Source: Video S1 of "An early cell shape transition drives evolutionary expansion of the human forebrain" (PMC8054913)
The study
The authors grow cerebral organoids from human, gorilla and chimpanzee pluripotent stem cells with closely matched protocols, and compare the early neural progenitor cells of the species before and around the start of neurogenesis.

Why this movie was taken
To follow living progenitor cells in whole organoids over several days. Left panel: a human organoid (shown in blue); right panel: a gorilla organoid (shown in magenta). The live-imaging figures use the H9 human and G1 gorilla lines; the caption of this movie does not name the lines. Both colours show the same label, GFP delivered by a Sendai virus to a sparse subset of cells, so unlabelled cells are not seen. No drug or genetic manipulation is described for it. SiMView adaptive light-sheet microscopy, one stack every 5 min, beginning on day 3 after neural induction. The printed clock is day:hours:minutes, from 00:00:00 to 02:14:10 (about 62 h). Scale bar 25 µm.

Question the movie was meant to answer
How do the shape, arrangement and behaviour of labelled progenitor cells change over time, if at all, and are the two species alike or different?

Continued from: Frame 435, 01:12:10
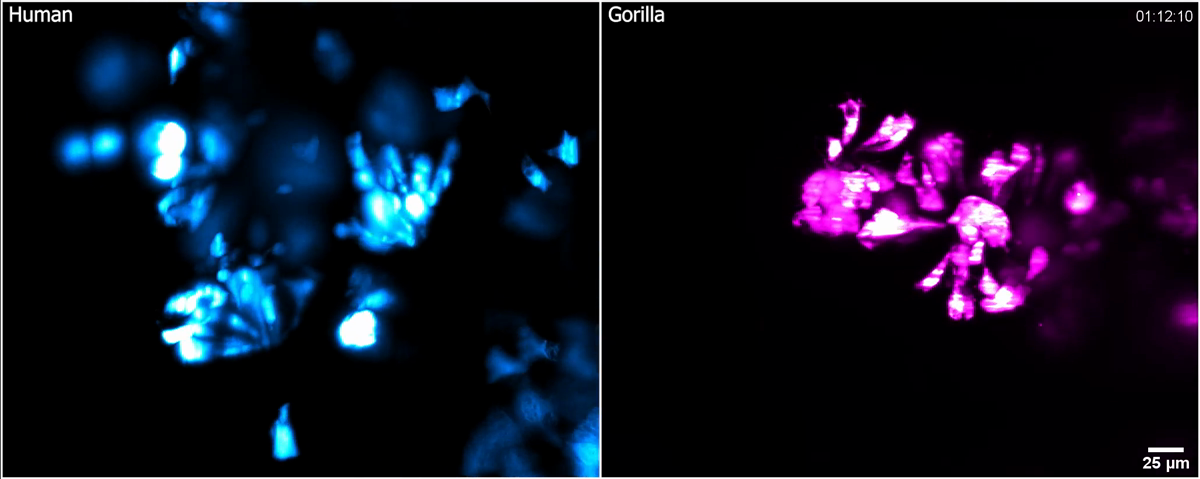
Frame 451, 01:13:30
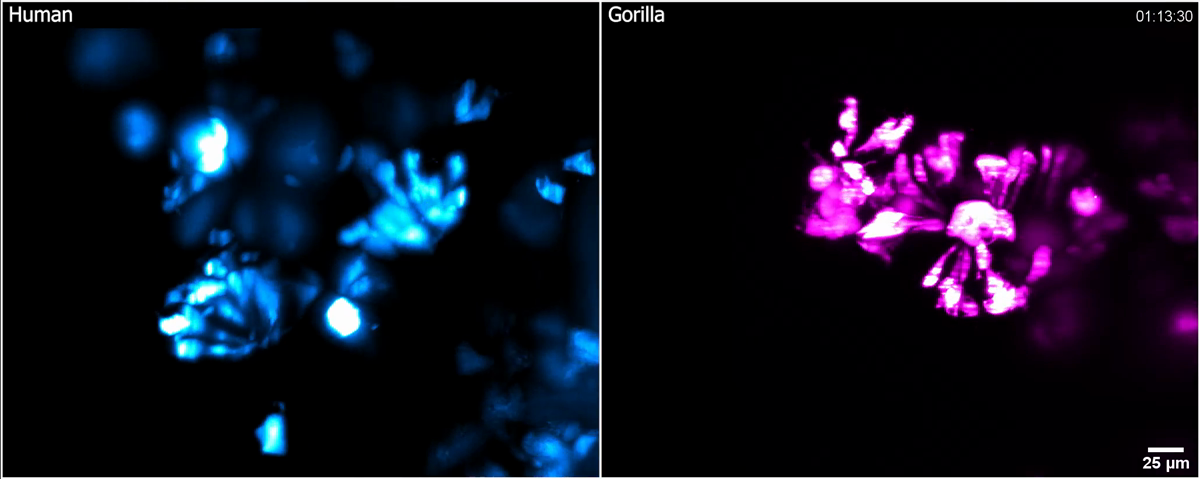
The gorilla rosette is showing its bottle-shaped plan more fully. Below the shared centre, club-ended cells hang from thin stalks, and above it flat-topped columns become distinct from about 01:12:40, their stalks also pointing inward. Volume held away from a narrow, anchored end would give this shape. The bright dome at the centre is about 40 µm wide, too broad for one dividing cell, so it is probably several cells overlapping or seen end-on.

In human, the lower left fan again resolves into slender cells. One bright cell at its outer edge appears as a long diagonal rod by 01:12:40, then as a blunt body by 01:13:30; contraction or tilt could explain this. The isolated wedge packs its volume into a broad, blunt body, but its spire does not disappear: it thins until only a small bead marks its tip at 01:13:00–01:13:20. Volume leaving a standing process would look like this. The lower right cell is round again.

The two bodies at the human left edge stay joined at one end and open into a V from about 01:12:30, as the sisters of the first upper left division did, before overlapping in view. That supports division rather than chance overlap. Gorilla stalks look thinner, but one rosette is not a firm species contrast.

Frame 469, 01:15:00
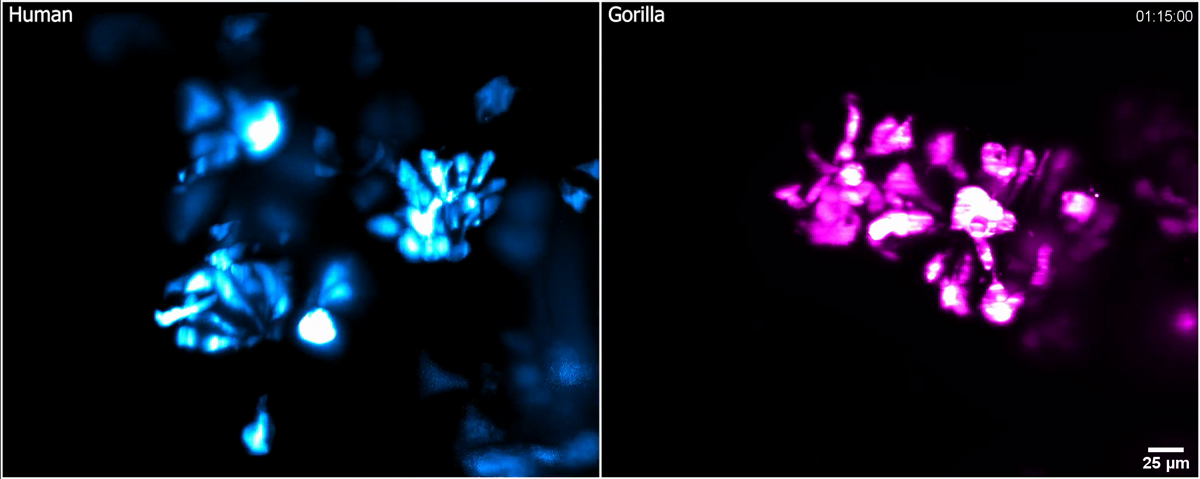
The human central progenitors are now arranged more like a rosette than a one-sided fan. Their arms separate progressively and by 01:15:00 point outward along several sides of a bright, shared core. Cells re-extending around a common centre would explain this, but the group is still drifting, so turning may be exposing an existing arrangement.

In the lower left fan, slender cells converge inward, and the outer cell that had become blunt is again a rod roughly 35 µm long. The isolated wedge's spire thickens again by about 01:14:00 with its tip in the same direction, so volume seems to shift in and out of a lasting process. The lower right ball stays compact while the cells beside it sharpen into a V with its point toward the ball.

In gorilla, one bulb-ended cell below the shared centre appears on a thread-like stalk by 01:15:00, possibly with a second cell overlapping its inner part, while neighbouring columns look shorter or lose their stalks. Volume shifts or tilt could cause this. With a human group now resembling the gorilla rosette, radial arrangement itself does not separate the species here.

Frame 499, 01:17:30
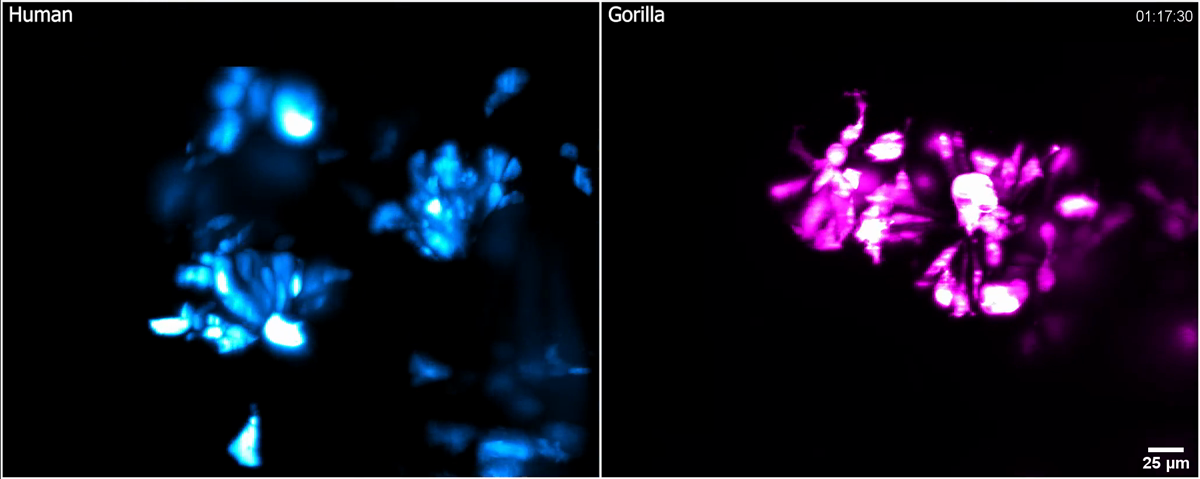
The lower left human progenitors and the bright cell to their right now look like parts of one epithelial fan. The fan's cells become clean wedges, broad outside and thread-thin inside, up to about 45 µm long. Meanwhile the bright cell moves roughly 20 µm toward their meeting point, and the V-shaped pair beside it closes against the fan's flank. My earlier treatment of these as separate groups was therefore probably wrong. Tissue turning could bring them into line, although real closing-up is possible. The bright cell sits where an apical division would be expected, but it only becomes oblong and angular, without splitting.

In gorilla, the thread-like stalk seen at 01:15:00 is lost by about 01:15:50, then several thin stalks with swollen outer ends reappear below the centre by 01:17:00. The left-hand cells also radiate around their own focus, suggesting a second rosette. One upper cell there keeps a slender process with a forked outer tip, perhaps a basal process. Gorilla stalks look thinner, but the human wedges also narrow sharply, so the contrast remains tentative.

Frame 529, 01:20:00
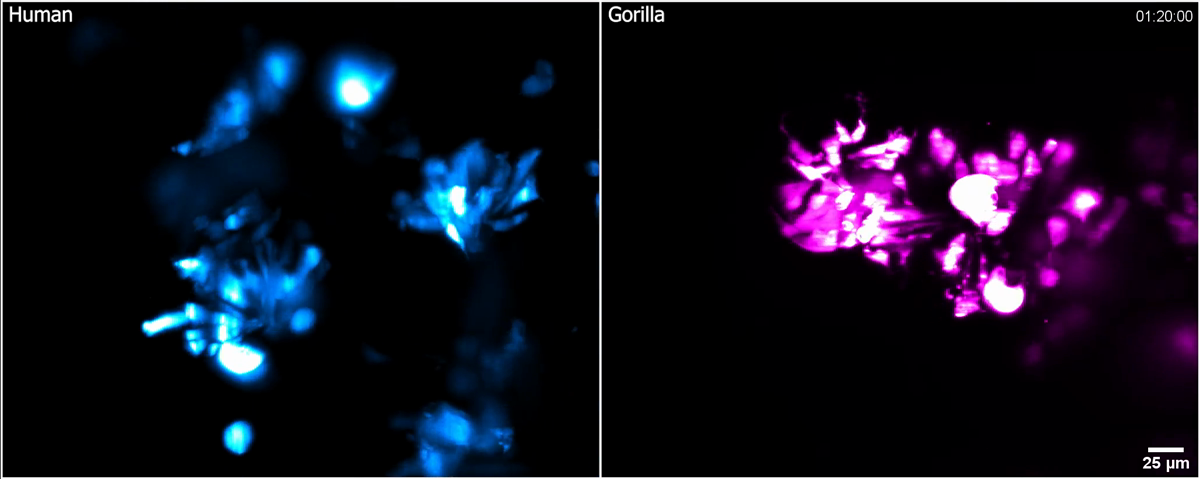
Some gorilla cells below the shared centre appear to be breaking up. From about 01:18:00 their stalks and bulbs become beaded, small round pieces lie around them by 01:18:20, and only short remnants remain by 01:20:00. Cell death or blebbing is likelier than nuclear movement, which should keep the outline continuous, although loss of focus contributes. Beside them, a bright body becomes a notched ball roughly 25 µm wide. The left-hand cells keep slender columns and extend several fine, branched outer processes, so the damage looks local.

The isolated human wedge is probably entering mitosis. It keeps its spire until about 01:19:30, then loses both spire and broad base within 20 minutes and is a smooth ball about 20 µm across by 01:20:00, lying some 10 µm nearer the spire end. Unlike its earlier changes, this leaves no process in view. In the lower left fan, a second round body appears beside the converging inner ends at 01:19:50–01:20:00, where apical rounding would be expected. The bright cell I placed at the fan's meeting point shifts roughly 35 µm away from it, so that apical-division suggestion was probably wrong. The central human cells narrow toward one side, again more fan than rosette. No firm species contrast follows.

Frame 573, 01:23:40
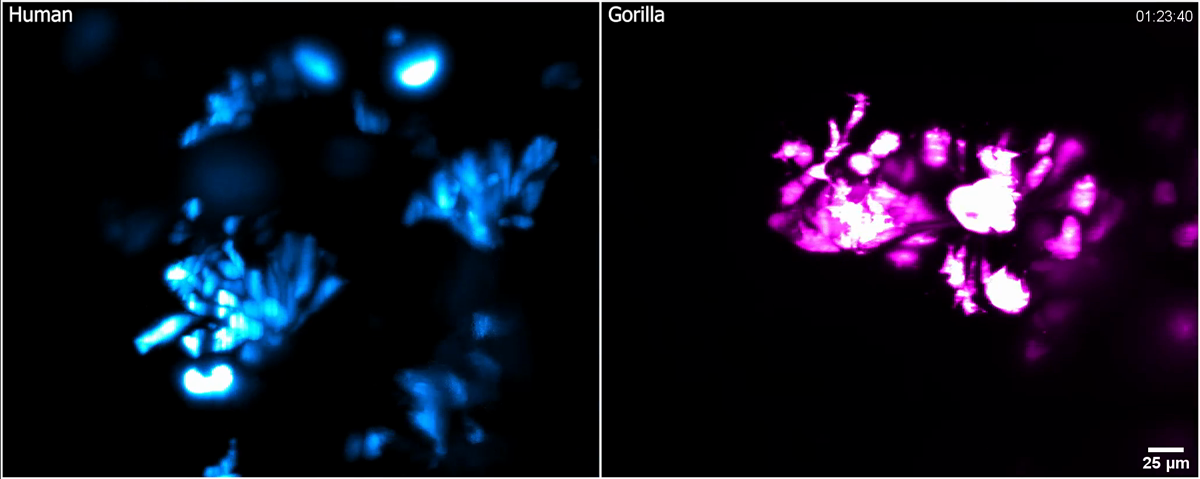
The isolated human wedge divides. The ball holds until 01:20:10, and at 01:20:20 it is two bodies aligned along the old spire axis, their centres about 17 µm apart. Both persist. They come back into contact by 01:21:00 and lengthen together, the inner one tapering along the line of the old spire, as they drift toward the edge of view. Process withdrawal, a ball lasting about 20 minutes and re-extending daughters match the mitosis of human neuroepithelial cells seen in slices and organoids (PMC5290330); radial glia there keep their basal process.

The round body at the lower left fan's inner ends widens at 01:20:20, has a paired outline at 01:20:30 and lengthens outward by 01:21:00, perhaps another division, but crowding hides a second cell. From about 01:21:20 that fan opens into slender cells lying side by side, roughly 40–50 µm long. The bright cell at its edge stays crescent-shaped until about 01:22:20, then becomes two-lobed; overlap or bending is as likely as division. The bright upper cell becomes a smooth oval.

In gorilla, stalks below the centre are visible again by 01:21:20 and club-shaped bodies persist, so my cell-death reading was probably too strong. Left-hand columns give way to rounder bodies around a bright core, while one branched process lengthens outward, perhaps basally. Long, thin cells in both species still permit no firm contrast.

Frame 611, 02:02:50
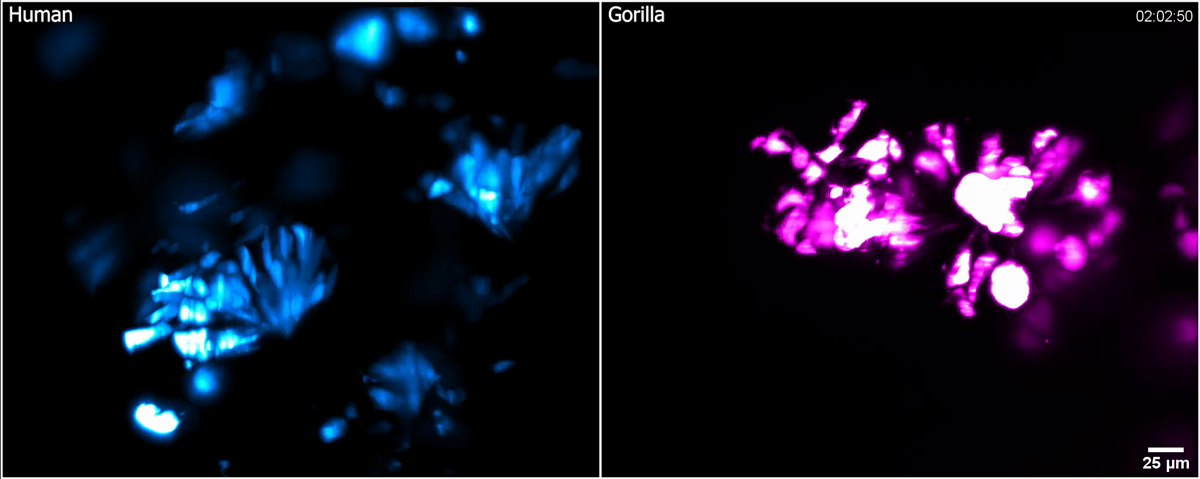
The lower left human progenitors now form their clearest epithelial fan: wedge-shaped cells, roughly 40–50 µm long, lie side by side and sharpen progressively from about 02:01:20, their inner ends meeting nearly at a point. Some re-extension is likely, though tissue turning may align the fan with the view. In the central group, a small bright body appears near the converging ends around 02:00:40 and persists without splitting, so its position alone does not establish an apical mitosis.

The two-lobed cell is carried over 40 µm away from the fan without dividing. Instead, one end breaks into small round pieces at 02:00:50–02:01:10, and the largest drifts clear and fades by about 02:02:10, leaving a curled main body. Blebbing of a stressed or extruded cell fits this. The bright upper oval stays smooth until about 02:01:50, then within half an hour becomes a dimmer group of rounded pieces, which separate further; apoptotic fragmentation fits best, although it is near the edge of view.

Gorilla cells largely keep their radial arrangement. The body below the centre smooths into a ball, while the right-hand cells look rounder. Human cells taper gradually, whereas several gorilla cells end abruptly in stalks, but this contrast remains tentative.

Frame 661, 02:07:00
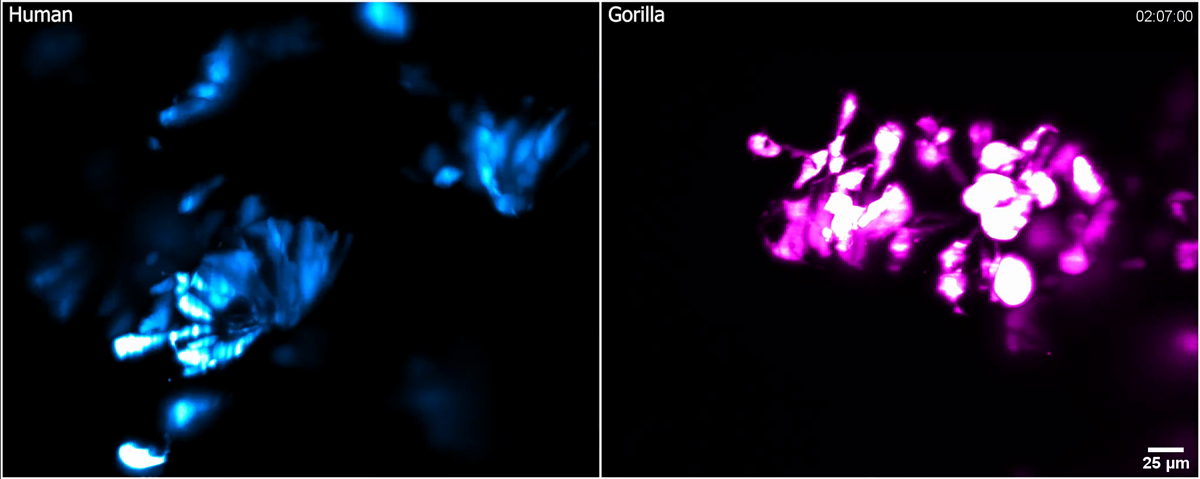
The gorilla progenitors increasingly keep their volume in a bulb on a narrow stalk. In the left-hand group, two outer cells become club-shaped by 02:07:00, their thin stalks running back to a shared core, as expected if the nucleus fills one end and the process is slender. The bright central mass divides into lobes by 02:04:20 and several rounded bodies by 02:07:00, supporting my reading of overlapping cells; some could be rounding apically to divide, but no split is clear. The ball below stays round for about four hours, too long for simple mitosis.

In human, the bright lower left cells and their neighbouring fan now converge from opposite sides on a dark gap, perhaps a lumen, so they probably form one rosette. Their cells, and those at upper right, still taper gradually. The lower right group vanishes, returns at 02:04:20 and fades again, so focus loss explains this better than death. The bulb-versus-wedge contrast strengthens, but remains based on one organoid per species.

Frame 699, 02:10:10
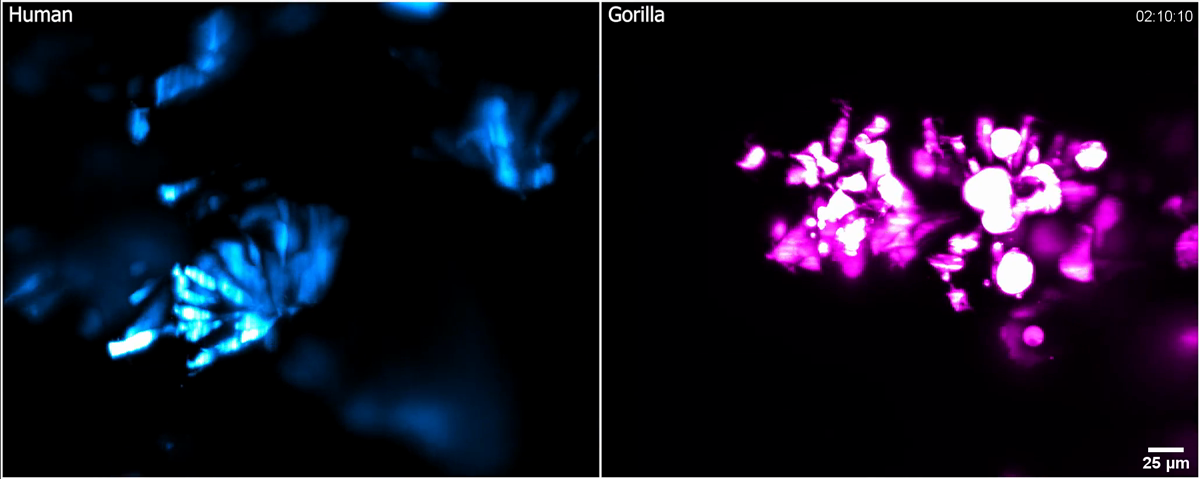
The human progenitors still divide within their fans while keeping a gradually tapering shape. In the upper right fan, an elongated body at the flank shortens from about 02:09:40, is a ball at the fan's converging inner end at 02:10:00, and is two small bodies side by side at 02:10:10. An apical mitosis would look like this, although neighbours crowd the pair. The lower left cells now share a single point of convergence. Their tapered cells separate into a broad radial fan, with outer ends up to about 70 µm from that point. The dark gap I suggested as a lumen closes from view by 02:09:00, so it may instead have been unlabelled tissue or a different plane. Turning of the tissue could reveal this arrangement.

In gorilla, the long-lived ball below the centre is probably a rounded, unhealthy or extruded cell shedding material. Two small spheres appear against it by 02:07:30. One, about 12 µm wide, moves some 20 µm farther away by 02:10:10, dimming and swelling slightly. Blebbing fits better than equal division, though a separate cell drifting past is possible. Beside it, a stalked cell breaks into distinct pieces, reviving local cell death as an explanation. Other bulbs on narrow stalks persist, keeping the species contrast, still from one organoid each.

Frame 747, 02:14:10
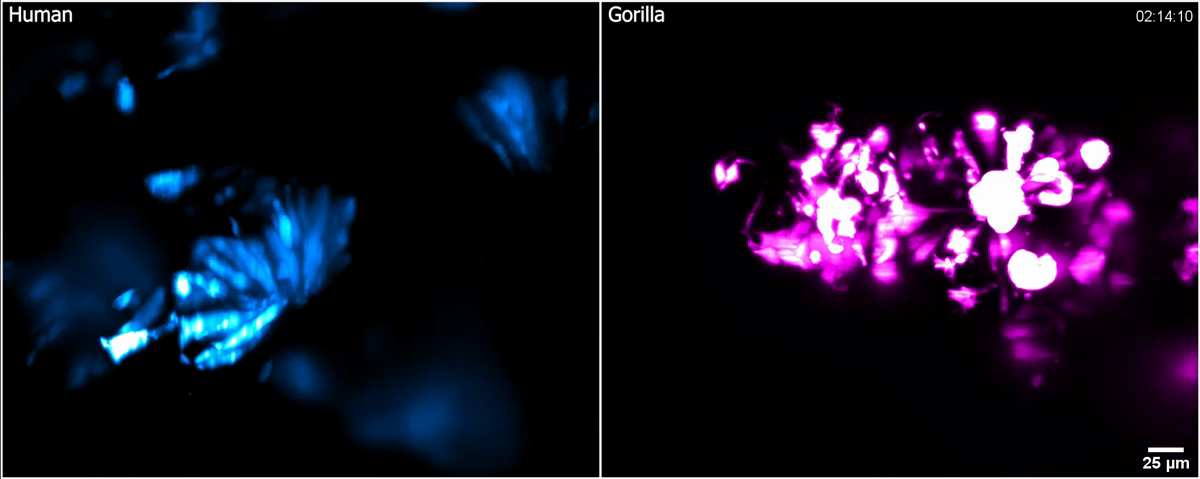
The gorilla progenitors end the movie with much of their visible volume in bulbs on narrow stalks around a shared core, while the human cells keep tapering gradually along their length. In gorilla, the round body above the core gains a stem by about 02:12:50 and becomes club-shaped, and a cone-shaped cell to its left trails a fine thread toward the core by 02:14:10. In human, slender wedges line both sides of a short seam, so they converge along a line rather than the single point I described. In the upper right fan, the bodies of the new pair spread along the inner edge by 02:10:30, and one lengthens outward again by 02:11:00, as a re-extending daughter would; the group then sharpens into a fan.

The gorilla ball notches on one side by 02:12:50, then broadens to two unequal lobes without separating; blebbing or overlap remains likelier than division. Its small neighbouring sphere vanishes after 02:13:30, by rupture or leaving focus. The nearby pieces persist, leaving death unproven.

The contrast would fit gorilla cells thinning toward a radial-glia-like shape sooner, but one organoid each and viewing angle make that only an inference, and saturated GFP in the brightest gorilla cells may exaggerate their bulbs.

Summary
Early neural progenitors are polarised epithelial cells. In other vertebrates they span from an apical lumen to a basal surface, with nuclei moving along that length. At 00:00:00, human cells are mostly scattered and compact; gorilla cells are clustered and some already elongated. By 00:22:00, gorilla cells radiate around a shared centre, and human cells remain short and varied. Human fans come and go through day 1 as cells change shape and the tissue drifts or turns. From 02:01:20, tapered human cells sharpen into lasting fans, ending at 02:14:10 on both sides of a short seam. In gorilla, swollen bodies on narrow stalks become distinct from about 01:07:50. They fluctuate, with some beaded or broken stalks near 01:20:00, but are prominent from 02:07:00 to the end. Radial convergence suggests rosettes around apical surfaces, although no junction, nucleus or lumen is marked. Human cells divide: three separate cells draw in their processes, become balls for roughly 10–30 minutes, split into two and re-extend (00:08:20, 00:21:20, 01:20:20), and several others probably do so. No gorilla division could be resolved in the crowded cluster.

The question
The movie answers this partly. Both species have dynamic progenitors that elongate and gather into radial groups, so arrangement alone does not separate them. Shape differs more by the end. Human cells narrow gradually along their length, whereas many gorilla cells concentrate volume in a bulb and narrow abruptly to a stalk. The frames at 01:07:50, 02:07:00 and especially 02:14:10 show this; 00:22:00 already hints at slimmer gorilla columns. The clearest human divisions begin with process withdrawal, as in neuroepithelial cells; radial glia studied elsewhere keep their basal process (PMC5290330). Gorilla progenitors may therefore thin towards a radial-glia-like form sooner, but that is inference. One organoid per species, drift and viewing angle limit it, and about a quarter of the labelled gorilla area is saturated from 02:07:00, which may exaggerate bulbs. Division rates cannot be compared.

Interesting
1. A human cell at lower right seems to move its volume about 25 µm along a thin process (00:17:30–00:18:50), round up at the far end and split by 00:19:10, beside a bright neighbour that stays put. Interkinetic nuclear migration to an apical mitosis would explain this. Confidence is moderate, since the cells overlap. A nuclear reporter with a junction marker, and myosin inhibition, would test it.

2. The isolated human wedge has two different roundings. Near 00:23:00 it is a ball for about an hour and gains a small lobe that breaks into pieces by 01:05:40; at 01:20:20 it splits into two bodies that both persist. The first could be a division that lost a daughter, or blebbing. Confidence is high for the second division, low for the cause of the first. A caspase reporter and a chromatin marker would separate these.

3. The brightest cells look least healthy in both species. A human oval fragments around 02:02:10, another bright human cell sheds pieces near 02:01:00, and a bright gorilla body stays rounded for hours, gains small spheres by 02:07:30 and ends bilobed. Stress from the virus, GFP load or light, or extrusion, could explain this. Confidence is moderate that the pattern is real, low about its cause. Dim, uninfected and unimaged controls with a live caspase reporter would test it.

